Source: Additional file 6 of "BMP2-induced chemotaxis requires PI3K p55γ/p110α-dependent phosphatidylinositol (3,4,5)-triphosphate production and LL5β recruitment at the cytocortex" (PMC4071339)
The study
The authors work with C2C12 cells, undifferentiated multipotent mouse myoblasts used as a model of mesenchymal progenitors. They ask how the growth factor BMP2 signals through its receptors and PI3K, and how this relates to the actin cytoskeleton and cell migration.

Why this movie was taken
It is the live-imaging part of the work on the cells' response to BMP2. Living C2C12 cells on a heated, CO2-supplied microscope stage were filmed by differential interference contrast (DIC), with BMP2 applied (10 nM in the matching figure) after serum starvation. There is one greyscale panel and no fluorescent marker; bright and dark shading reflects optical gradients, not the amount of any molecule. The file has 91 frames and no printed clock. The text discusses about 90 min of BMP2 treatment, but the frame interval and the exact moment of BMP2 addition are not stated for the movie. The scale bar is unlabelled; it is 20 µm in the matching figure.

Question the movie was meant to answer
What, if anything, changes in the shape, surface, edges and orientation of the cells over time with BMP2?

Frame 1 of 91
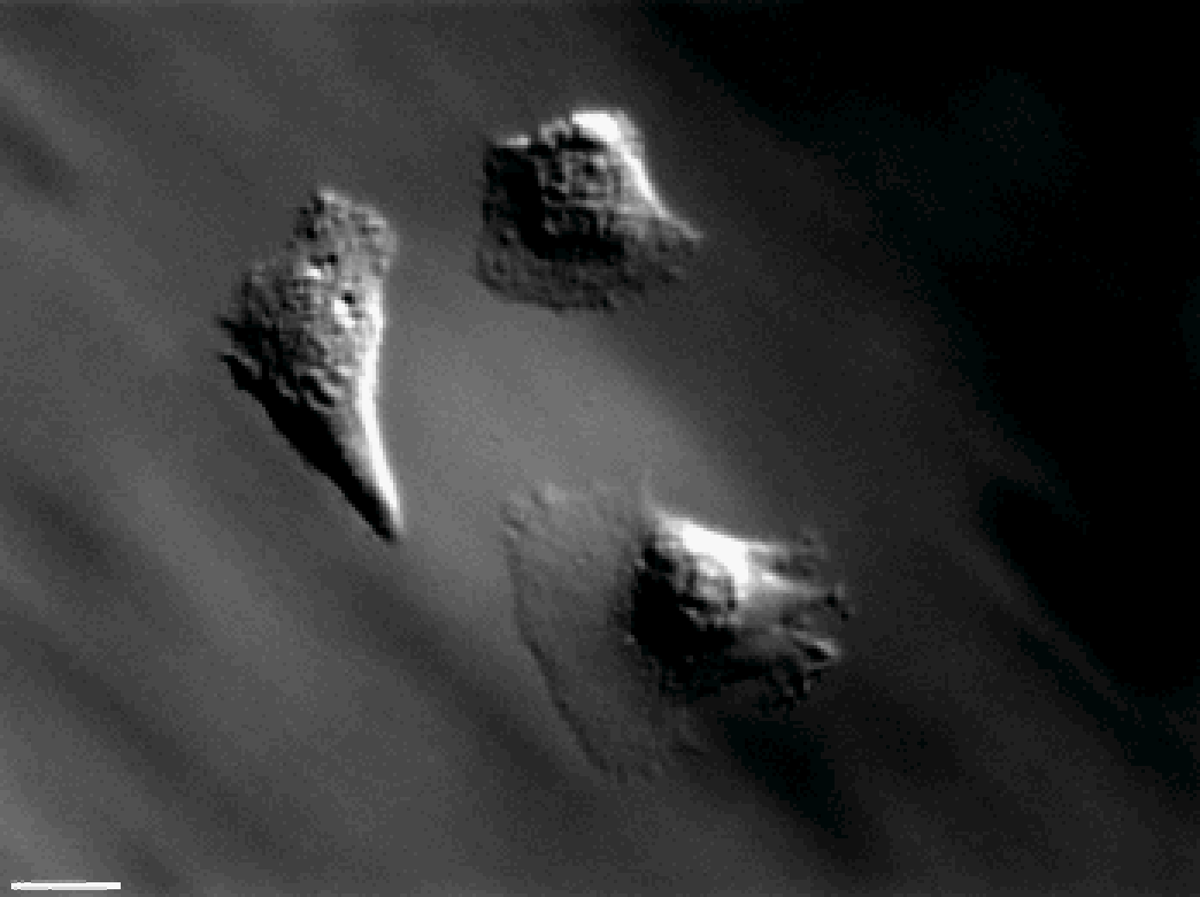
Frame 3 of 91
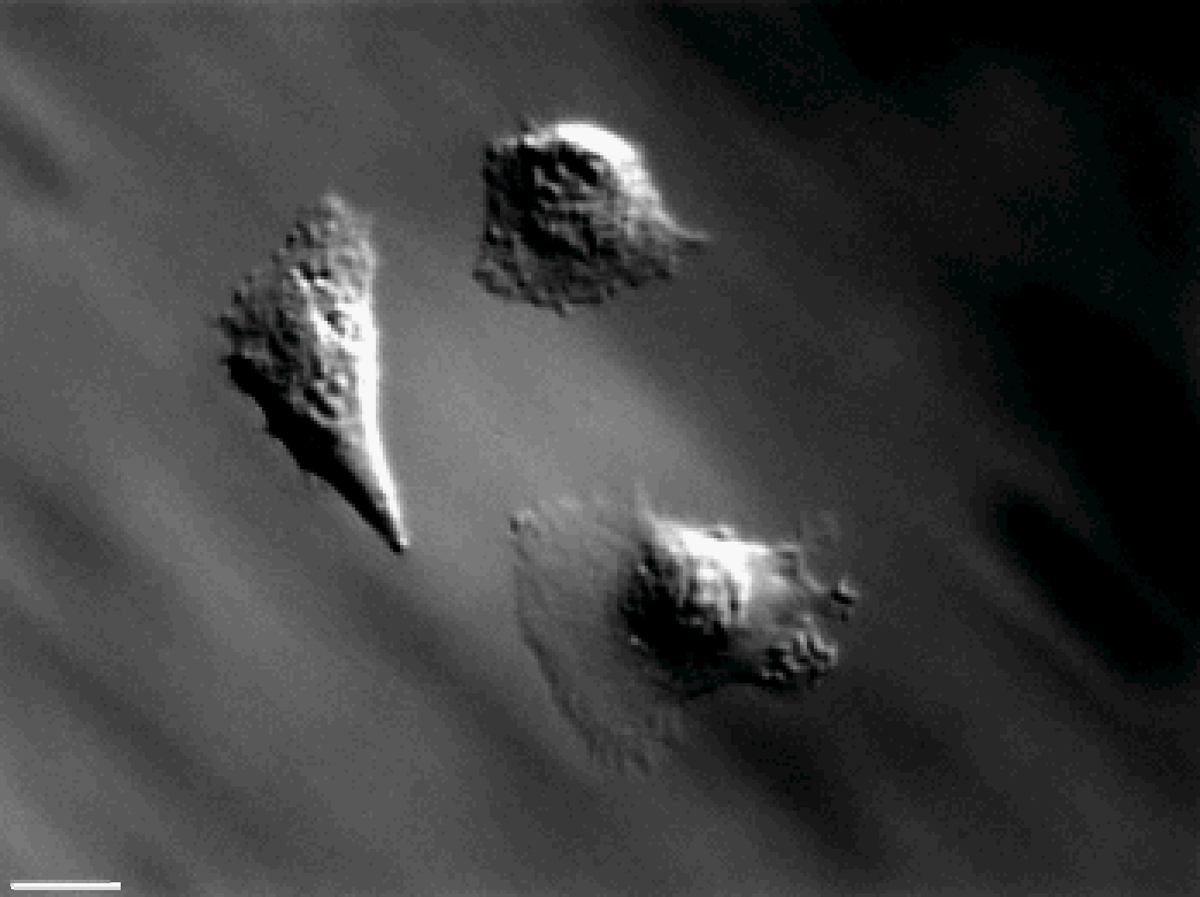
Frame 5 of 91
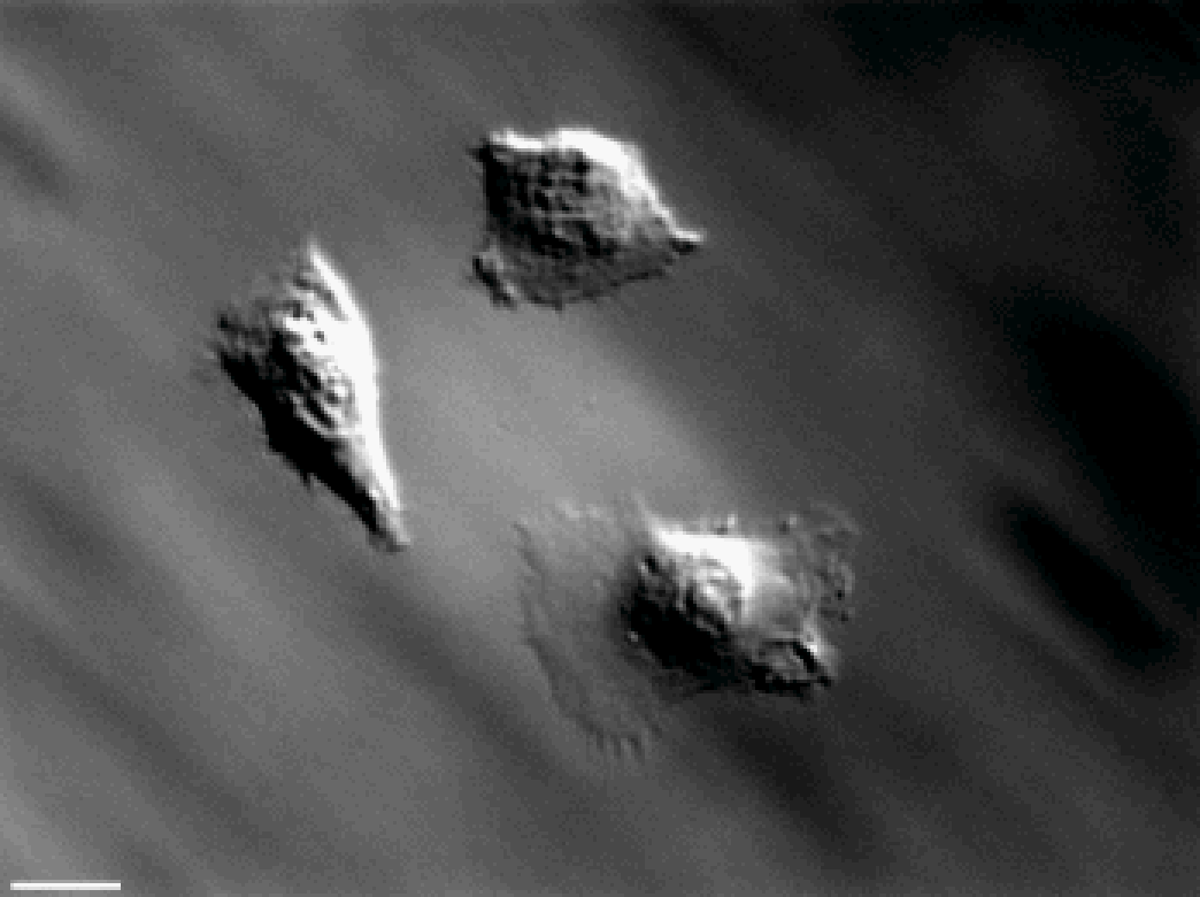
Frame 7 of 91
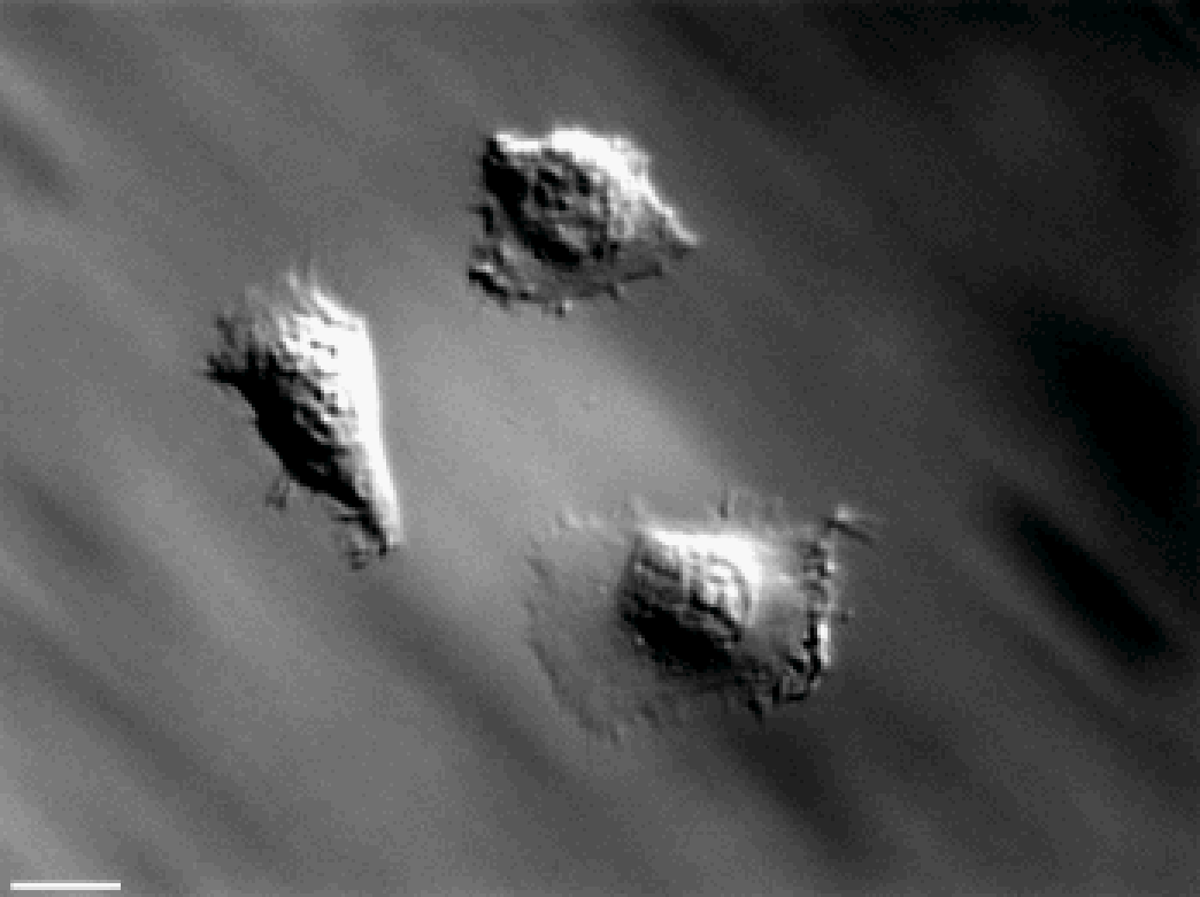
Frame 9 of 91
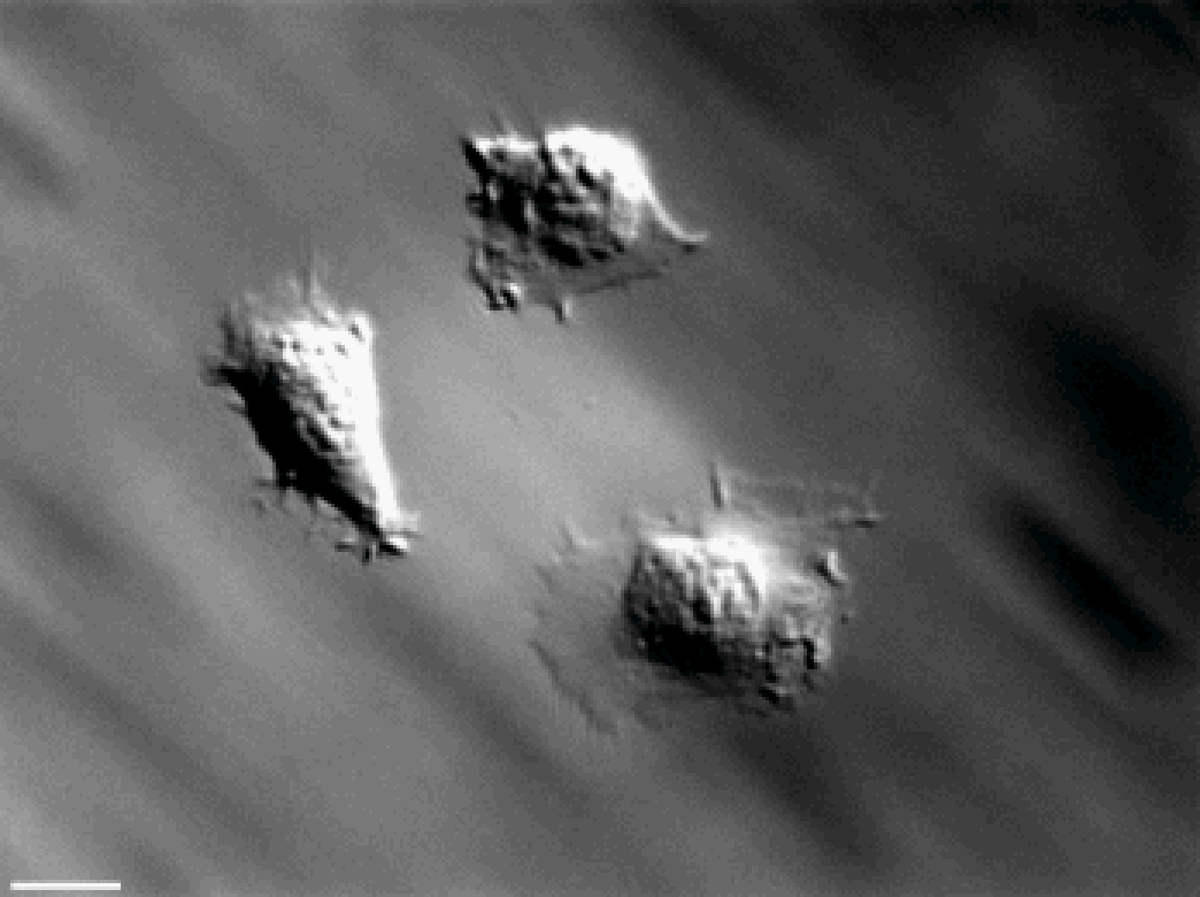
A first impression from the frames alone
Separate cells switch to spiky, ruffled edges within the same few frames. In frames 1-3 the compact cell has an even, thin skirt and the tailed cell has smooth flanks. By frames 8-9 both carry spikes and knobby folds, and the third cell has replaced its ragged fingers with a veil and upright ridges. None of the cells touch. Near-simultaneous onset in cells of different initial shape fits a shared cue better than independent motility cycles. The cue could be BMP2, but also medium exchange, warming or the start of illumination. Ruffling then persists to frame 91, so it is not a brief shock response. Relief contrast rises over frames 1-10 and could exaggerate the onset, but new spikes outside the old margins cannot come from contrast alone.

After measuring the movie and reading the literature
Three separate cells grow new edge ruffles together
Three of three non-touching mouse muscle-precursor cells in the paper's single film push out new spikes and folds within about three frames of one another near the start, which fits the paper's report that BMP2 triggers ruffling, but the film has no untreated control and cannot show that BMP2, or any shared cue, was the cause.

What cannot be tested comes first. There is one movie, one field, three cells, two or three opening frames before change, no vehicle film and no marked addition. The cause of what follows is therefore inferred.

What is seen: in 3 of 3 cells, none touching, new spikes and folds appear outside the opening outline. Across nine measuring settings they reach a quarter of their plateau at frames 7-9 in the tailed cell, 8 in the compact cell and 6 in the third, with zero in empty background. The amount is exceptional, above every one of 13 later starting windows in each cell. The brightening in frames 1-10 is an additive offset with little change in contrast, so it does not make the spikes.

What went against the reading: restarting the same measurement later in the film gives comparable delays, and 2 of 13 later windows are as tight, so the close timing is weak evidence of a shared trigger. Measured over the whole cell, activity rises clearly only in the third; in the other two it mostly moves, as when the tailed cell's front collapses while its tail begins to ruffle. The onset is a ramp, not a switch. Two cells already carry folds or jagged edges in the first frames. Persistence holds clearly only for the third cell.

The best explanation remains a cue near the start, most likely BMP2, at about 55%. The paper's PBS and PI103 examples point that way, but they are fixed, unpaired images without ruffle counts, and one PI103 cell still shows a small ruffled protrusion. Micromanipulator delivery and the settling brightness leave handling or illumination open, and chance coincidence cannot be dismissed with three cells.

The biology is in the source paper. It reports BMP2-induced ruffling at 0-30 min for this movie and shows these three cells in Figure 5C. The nearest earlier work opened, PMC3030584, found more C2C12 cells with cortical actin protrusions after BMP-2. Only the per-cell timing is left over, and it is not strong enough to stand as a finding.

One caution: by eye the figure's PBS, 30, 60 and 90 min panels match frames 1, 12, 63 and 91, which does not fit an even clock, so frames should not be converted to minutes. A vehicle-first film with marked addition, many cells, and BMP receptor or PI3K inhibitors would decide the cause.

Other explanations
1. Handling, warming, medium disturbance or start of illumination, alone or as the main cause (about 25%). For: micromanipulator delivery on the heated stage; additive field-wide brightness change over frames 1-10. Against: the third cell's activity stays raised long after, but the other two barely do, so this is weak. Untested.

2. Independent motility, or cells already changing as filming began (about 20%). For: three cells only; a ramp starting at frames 2-3; 2 of 13 later windows equally tight; activity relocates rather than rises in 2 of 3. Against: the amount of new relief is unmatched later in all three.

3. Contrast or display artefact (<2%). Against: additive brightening, small gain change, zero new relief in background.

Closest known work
Nearest: PMC4071339 (source paper, passages opened): same cells, same event, described as BMP2-induced ruffling at 0-30 min. Left over here: only the per-cell timing and the tailed cell's front collapse, in 3 cells.

PMC3030584 (passages opened): BMP-2 in C2C12 more than doubled the cells with cortical actin protrusions, blocked by a p38 inhibitor; fixed-cell scoring and 5-min migration films, no ruffle onset per cell in the passages read.

PMC11507850 (review, passages opened): growth-factor ruffles as a known class.

PMC8042924 (not opened; abstract opening only): photoactivated Rac1 ruffles.

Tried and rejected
Whole-cell segmentation: failed on thin lamellae, replaced by fixed zones and boxes.
Half-rise at frame 7 in all cells: close to a plain ramp's frame 8, dropped as evidence of synchrony.
Onset timing against later windows: 2 of 13 as tight, so timing alone dropped; amplitude kept.
'Ruffling rises in whole cells': clear in 1 of 3 only, dropped.
'Ruffling persists': kept for the third cell only.
Contrast gain and drift: rejected as causes. The 10-px shift in one corner at frame 91 was not investigated.
Longer intervals among early frames: shape correlation gave no clear sign, not a firm test.
Searches for light- or flow-induced ruffling: nothing directly matching.

